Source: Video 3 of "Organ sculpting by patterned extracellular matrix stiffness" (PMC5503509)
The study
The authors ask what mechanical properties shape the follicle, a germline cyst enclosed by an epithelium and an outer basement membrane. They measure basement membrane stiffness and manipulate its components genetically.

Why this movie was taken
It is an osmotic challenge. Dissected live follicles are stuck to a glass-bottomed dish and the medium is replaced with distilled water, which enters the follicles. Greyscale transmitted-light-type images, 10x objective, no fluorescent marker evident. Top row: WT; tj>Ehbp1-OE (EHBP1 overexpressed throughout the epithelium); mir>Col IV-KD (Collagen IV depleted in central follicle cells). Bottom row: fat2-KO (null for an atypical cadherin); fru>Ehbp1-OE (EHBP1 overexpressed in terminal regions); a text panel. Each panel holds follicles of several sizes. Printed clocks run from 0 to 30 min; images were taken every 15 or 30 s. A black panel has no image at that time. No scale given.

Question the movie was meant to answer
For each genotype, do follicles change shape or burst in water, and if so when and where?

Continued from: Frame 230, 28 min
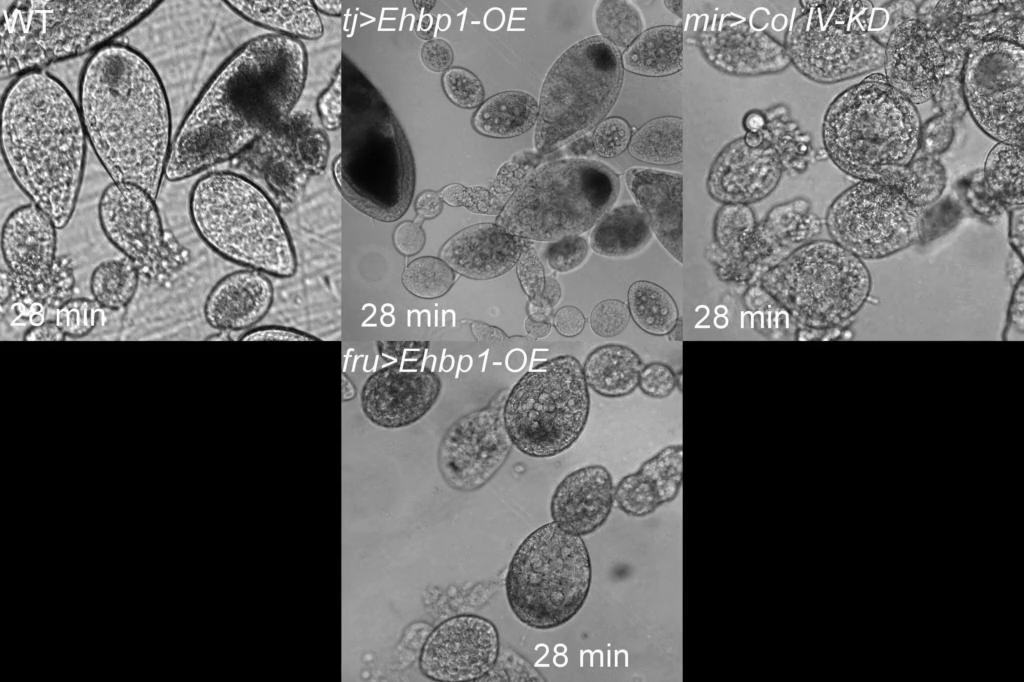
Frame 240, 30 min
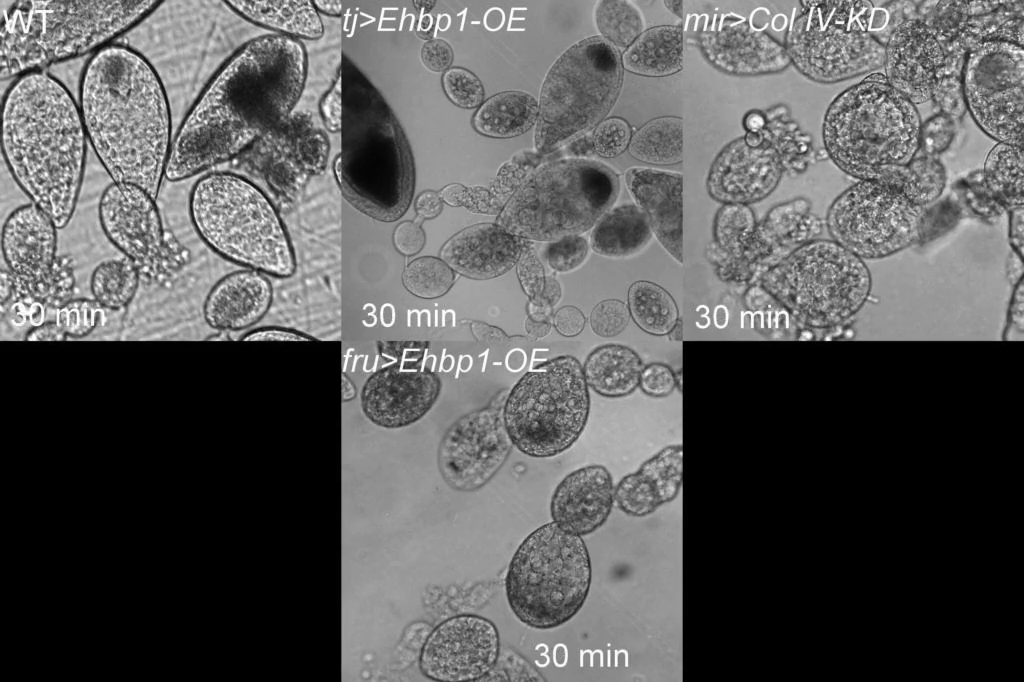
The follicles still in view end the half hour in a stable state: none in the four imaged genotypes newly tears, widens or visibly shrinks over these last two minutes, and existing blebs keep their size. Either wall tension balances the osmotic drive or solute loss has weakened it. Two large wild-type follicles end slightly narrower than at their widest, which hints at solute loss or slow leakage, though softer focus thickens their edges.

Across the movie, three large fat2-KO follicles burst: one opposite the oocyte, one at its tapered end in two stages, and one beside the oocyte end. In wild type, the clear failures were young follicles at their stalk-side poles, while large ones held. Col IV-depleted follicles widened most relative to length, and a large one tore midway along its flank at 18 min, so the depleted central wall probably became both more compliant and the weak point. The larger EHBP1-overexpressing follicles stayed closed; those of tj>Ehbp1-OE widened with little lengthening, so swelling and resistance to bursting are separable. Follicle age and numbers differ between genotypes, and wall stress rises with size and curvature radius, so this ranking is suggestive rather than a measurement of strength.

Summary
Each follicle acts as a pressure vessel: water enters by osmosis, and the epithelium and basement membrane resist swelling. Most swelling came within the first 11 min. Large wild-type follicles enlarged in width and length but stayed tapered. Larger tj>Ehbp1-OE follicles widened by about a quarter to a third with little lengthening, and fru>Ehbp1-OE follicles grew by roughly a fifth in both directions. One large Col IV-depleted follicle widened by about a third without lengthening and became nearly circular. Young follicles failed first: one in wild type split at its stalk-side pole at 2 min and another leaked by 4 min, while a Col IV-depleted follicle leaked near one end from about 1 min. Three large fat2-KO follicles then burst: one at 7 min, emptying its yolk by 9 min; one at 8 min, which lost its yolk only at 15-16 min; and one just after 10 min beside the oocyte end. A large Col IV-depleted follicle tore midway along its flank at 18 min. The remaining follicles held steady to 30 min. Fat2-KO was not shown after 24 min.

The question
The movie largely answers it. Wild type swells but stays tapered, and young follicles burst at stalk-side poles (2-4 min) while large ones hold. Fat2-KO large follicles burst at about 7, 8 and 10 min, at the end opposite the oocyte, at the tapered end, and to one side of the oocyte end; the second expelled yolk at 15-16 min. Col IV-depleted follicles round up, and a large one bursts in its central flank at 18 min. Neither EHBP1-overexpressing genotype shows a clear burst of a larger follicle through 30 min; a dark lump pushed from one small tj>Ehbp1-OE follicle near 2 min may be a local leak. Unequal ages, few follicles, unknown scale, the 12 min disturbance and missing late fat2-KO images prevent reliable burst rates.

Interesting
1. Yolk left the first burst fat2-KO follicle opposite the oocyte (7-11 min), and a second follicle released its yolk at the tapered end seven minutes after its first plume. Germline membranes or ring canals may have given way, letting oocyte contents cross the nurse cell region. A companion membrane-dye movie shows nurse cell membranes disappearing as a fat2 follicle bursts, which fits. I am fairly sure of the route but not the mechanism. Labelling germline membranes and yolk separately would show which barrier fails first.

2. In fru>Ehbp1-OE, the germline became droplet-filled and the yolk dispersed, whereas tj>Ehbp1-OE kept compact yolk to 30 min. Where EHBP1 acts in the epithelium might alter water entry or germline protection. Confidence is low, since stage or exposure could differ. Stage-matched follicles with a volume dye and membrane marker would test this.

3. The Col IV-depleted follicle that tore in its central flank held until 18 min, far longer than the young wild-type follicles that split at their poles by 4 min. A compliant wall may delay bursting by stretching, yet move the failure to the depleted zone. The site and time are clear, but this is one follicle, and age differs. Stage-matched bursting tests with labelled Collagen IV would show whether the tear starts where collagen is thinnest.

